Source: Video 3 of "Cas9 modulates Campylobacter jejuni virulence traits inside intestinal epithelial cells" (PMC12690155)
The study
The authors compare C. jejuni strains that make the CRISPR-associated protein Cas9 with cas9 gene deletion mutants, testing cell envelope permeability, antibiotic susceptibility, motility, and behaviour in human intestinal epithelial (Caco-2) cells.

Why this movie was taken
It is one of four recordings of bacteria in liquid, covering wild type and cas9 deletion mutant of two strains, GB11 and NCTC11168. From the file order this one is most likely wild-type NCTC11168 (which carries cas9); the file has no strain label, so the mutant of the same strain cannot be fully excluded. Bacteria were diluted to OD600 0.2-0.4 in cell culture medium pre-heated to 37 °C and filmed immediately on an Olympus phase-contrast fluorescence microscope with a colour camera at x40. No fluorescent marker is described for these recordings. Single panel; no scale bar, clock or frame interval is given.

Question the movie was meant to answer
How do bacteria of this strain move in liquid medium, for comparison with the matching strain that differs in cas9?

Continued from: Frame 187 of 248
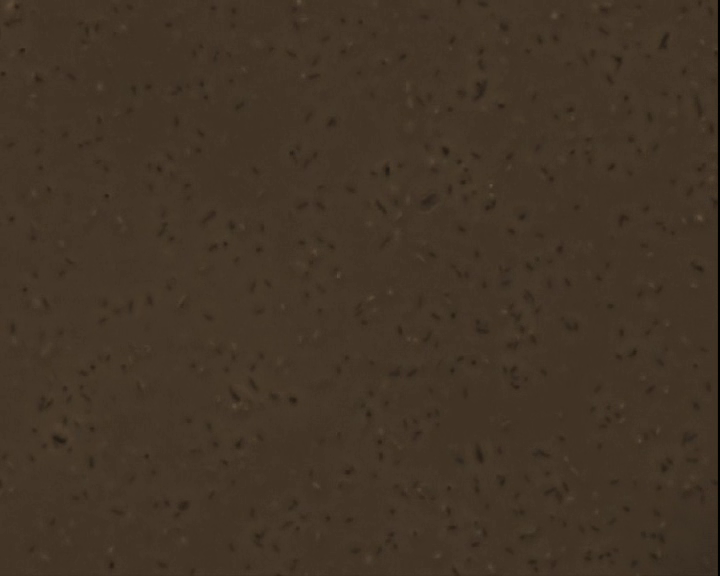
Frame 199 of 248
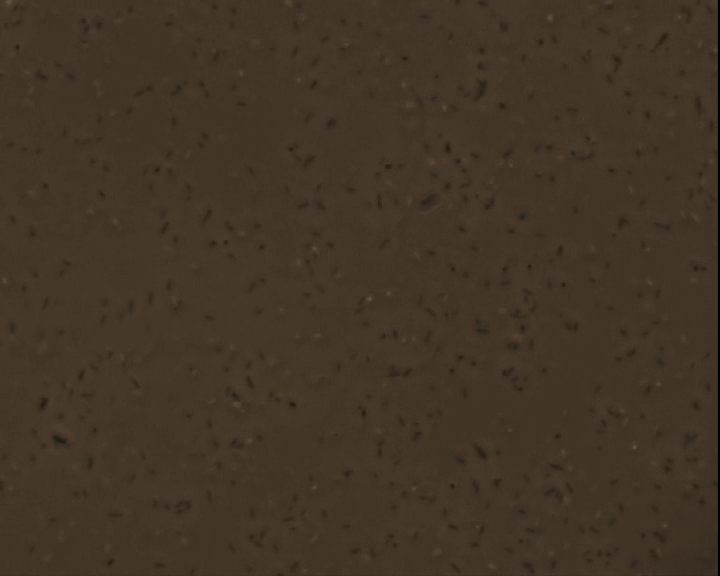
The large *Campylobacter* rod in the lower middle leans further from upright during the first half of the interval, in the direction of its recent slight tilt, then holds the new angle with its centre nearly fixed. Since it was last inclined the other way it has turned some 150 degrees in one sense, in steps with long stalls. That fits thermal rocking with intermittent sticking, and a weak or pausing motor is not excluded. The smaller rod to its right starts to move again, advancing about a body length from where it had paused.

Two cells swim fast and straight. Above the V-shaped pair one covers about eight body lengths, and far to the left of the slanted chain another crosses a similar distance, on unrelated headings. In the upper middle, an upright dark cell shrinks to a compact spot and reappears lying flat, probably after tipping through the viewing axis, though a neighbour may contribute. The curved cluster below the ring loosens, while the L-shaped pair persists. Most cells only jostle.

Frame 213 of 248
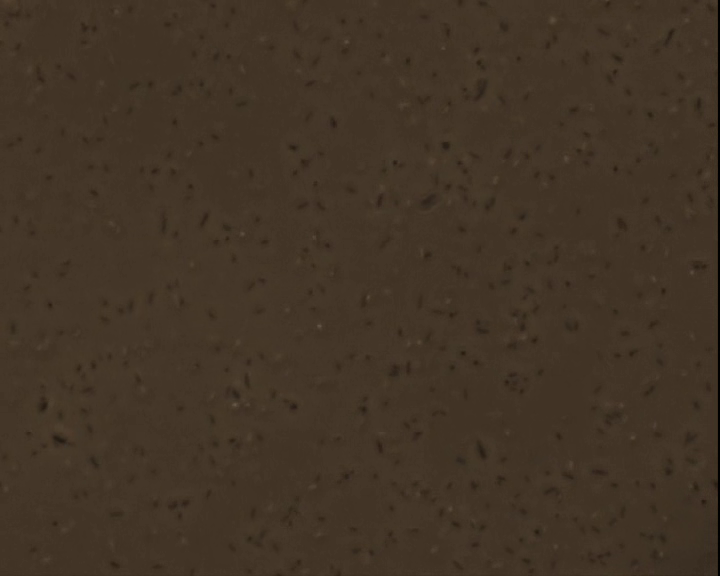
The slow *Campylobacter* swimmer picks up speed. The rod that came past the large rod shifts steadily to its far side, flattening until its long axis lies along its path and ending roughly three body lengths from its start. It can be followed as one cell, and its alignment with its own track is what flagellar thrust along the body would give; neighbours share no drift.

Several others swim in the same interval. A fast cell far to the lower left runs more than a dozen body lengths. Above the V-shaped pair one cell continues its straight run and then turns, while another leaves in the opposite direction. Left of the slanted chain a cell follows a tight curve. The large rod wavers at its incline, then swings back toward upright about a nearly fixed centre, still fitting thermal rocking with weak reversing torque possible. The curved cluster below the ring closes into a small circle, the L-shaped pair persists, and most cells only jostle locally.

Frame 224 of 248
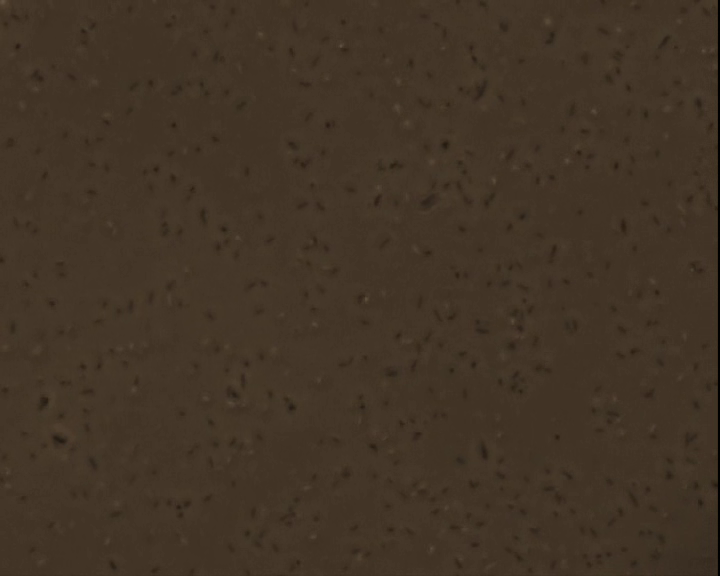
The *Campylobacter* rod that left the neighbourhood of the large rod keeps swimming: it shifts about three more body lengths in roughly the same direction, briefly passing over a short rod, and ends steeper as its path bends. The body turns with the path, as it should in a cell driven along its own axis. Together with its earlier advance this makes a sustained run that diffusion is very unlikely to produce.

Far to the lower left, the fast swimmer goes on for more than ten body lengths after a sharp change of heading, several times faster than this rod. Two such different speeds in one field suggest real variation among motile cells, or different drag near the glass. The small circle below the ring loses its even outline as its members jostle. The large rod straightens only slightly about its fixed centre, fitting thermal rocking, and the L-shaped pair persists. Most cells make no run.

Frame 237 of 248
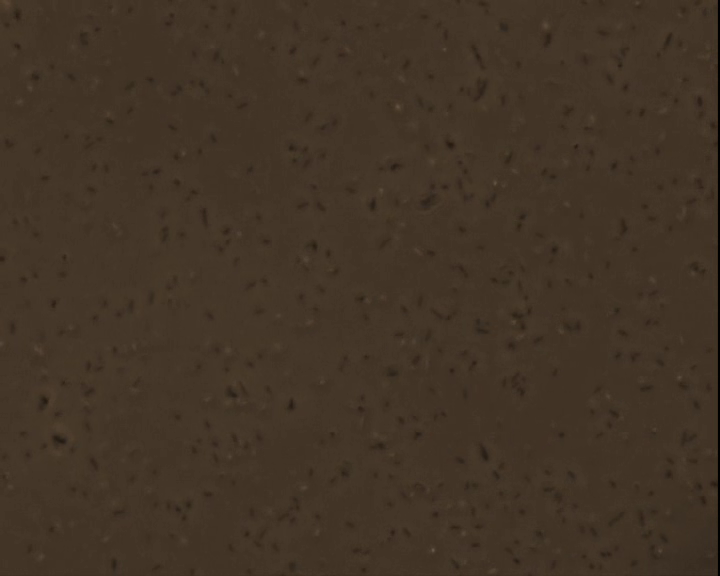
The slow *Campylobacter* swimmer beyond the large rod reaches a turning point. It advances another two to three body lengths while steepening to nearly upright, halts for a few frames, and by the end has begun to move back the way it came without swinging its body round. Halting and backing out along its own axis is what a reversal of thrust produces; in other work, *C. jejuni* does this by swapping which of its two flagella is wrapped and which pushes (PMC7332011). Flagella are not visible here, so that step is inferred.

A faster cell, first seen below the slanted chain, makes a sharp turn and then runs straight for more than ten body lengths, passing the large rod. Two other cells make short runs. The large rod stays near upright at first, then leans slightly further over in the second half, its centre almost fixed, in keeping with thermal rocking. The cluster below the ring changes outline without dispersing, the L-shaped pair keeps its form, and most cells only jostle.

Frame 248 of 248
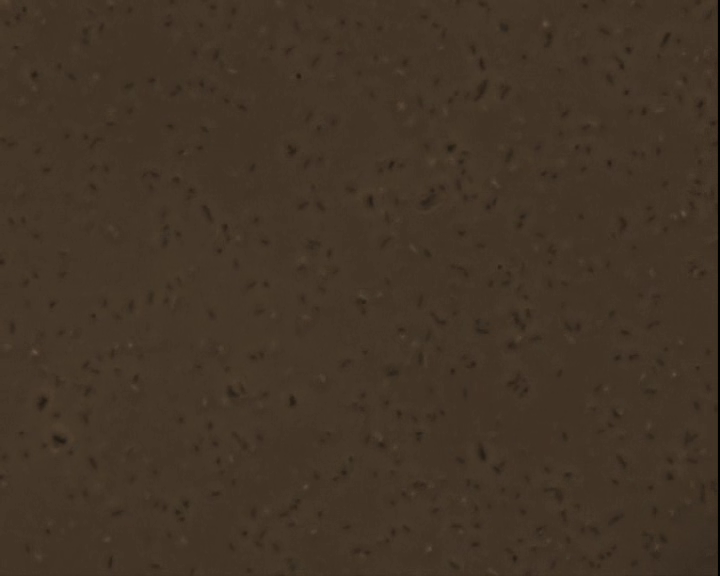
The slow *Campylobacter* swimmer completes its reversal. Beyond the large rod, the near-upright cell retreats from its turning point step after step, close to its own axis, and ends about four body lengths away and more slanted. Its outward and return runs share the same unturned body, so flagellar thrust that has changed direction is the natural reading, and the halt between them was the switch. Other cells also swim: one far to the right of the ring runs outward, and a few more make runs of about three body lengths.

The large rod straightens slightly early on, then barely turns. The L-shaped pair and the cluster below the ring hold together, and most other cells jostle locally.

The recording therefore shows a population of mostly non-travelling cells with a small but real motile minority, several swimmers in most intervals, moving in runs, curves and reversals. It cannot say whether Cas9 matters without the matching strain.

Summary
*Campylobacter jejuni* is a helical rod that, in other work, swims by rotating a flagellum at each pole. Here the flagella are not resolved, so cell movement is the only readout. Times are frame numbers.

Throughout, most of the several hundred cells jostle, tilt and regroup without shared drift; over about 30 frames a typical cell shifts half a body length. The L-shaped pair stays in place, probably stuck. The large rod pivots about a nearly fixed centre: flat at 72, inclined at 134, upright at 159–173 and slightly tilted at 248, with reversals and stalls. Brownian rotation is sufficient, though weak flagellar torque is possible.

A small minority swims, usually a few cells per interval. One darts back and forth (7–42); probably the same cell loops through an arc (57–72), runs past the chain to the ring (83–108), and shuttles across the V-shaped pair (106–137). A slower rod leaves the chain (110–132), creeps past the large rod (138–199), advances (199–232), halts and backs away about four body lengths (237–248). Faster cells cross ten or more body lengths in straight lines (72–83, 199–224).

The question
The movie answers it descriptively: in liquid this population is mostly non-travelling, with a motile minority of about one cell in a hundred at any time, moving in runs, curves and reversals. Paths point in unrelated directions past still neighbours, so flow and diffusion do not explain them. Swimmers out of focus would be missed, so the fraction is a minimum.

There is no scale or clock. Nearly every sixth frame repeats its predecessor, as when 25 frames per second are stored as 30, so the clip probably lasts about 8 seconds. Slow swimmers would then cover around 10 body lengths per second, compatible with the mean of 16 µm/s reported in broth (PMC10790790).

The strain is probably wild-type NCTC11168, but unlabelled. The last recording of the set, by file order the cas9 mutant, shows even fewer runs in a denser field, whereas in the first two, by file order GB11, a large share of cells swims. This is the direction expected from an earlier soft-agar study in which a cas9 mutant of NCTC11168 spread less (PMC6109747), but single recordings with different densities cannot show that Cas9 affects motility; that needs replicates tracked cell by cell.

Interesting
First, why do so few cells swim? NCTC11168 stocks range from almost non-motile to hypermotile (PMC5289688), so genetic variation is a plausible cause, as are sticking, idle motors or stress. I am confident of the low fraction, not its cause. Flagellar staining, sequencing of the stock and filming away from the glass would separate these.

Second, the swimmers reverse without turning their bodies (12–24, 122–134, 232–248). In other work reversals swap which flagellum is wrapped around the cell (PMC7332011). Confidence in the reversals is high, in the mechanism moderate. High-speed imaging of labelled flagella, and a chemotaxis mutant, would test it.

Third, many profiles are compact (frames 72 and 248). Most are probably rods seen end-on, since some cells change between compact and elongated, but some could be coccoid cells, a form linked to stress or ageing. Confidence in coccoid cells is low. Focal stacks with viability dyes would test this, and whether such cells lower the motile fraction.

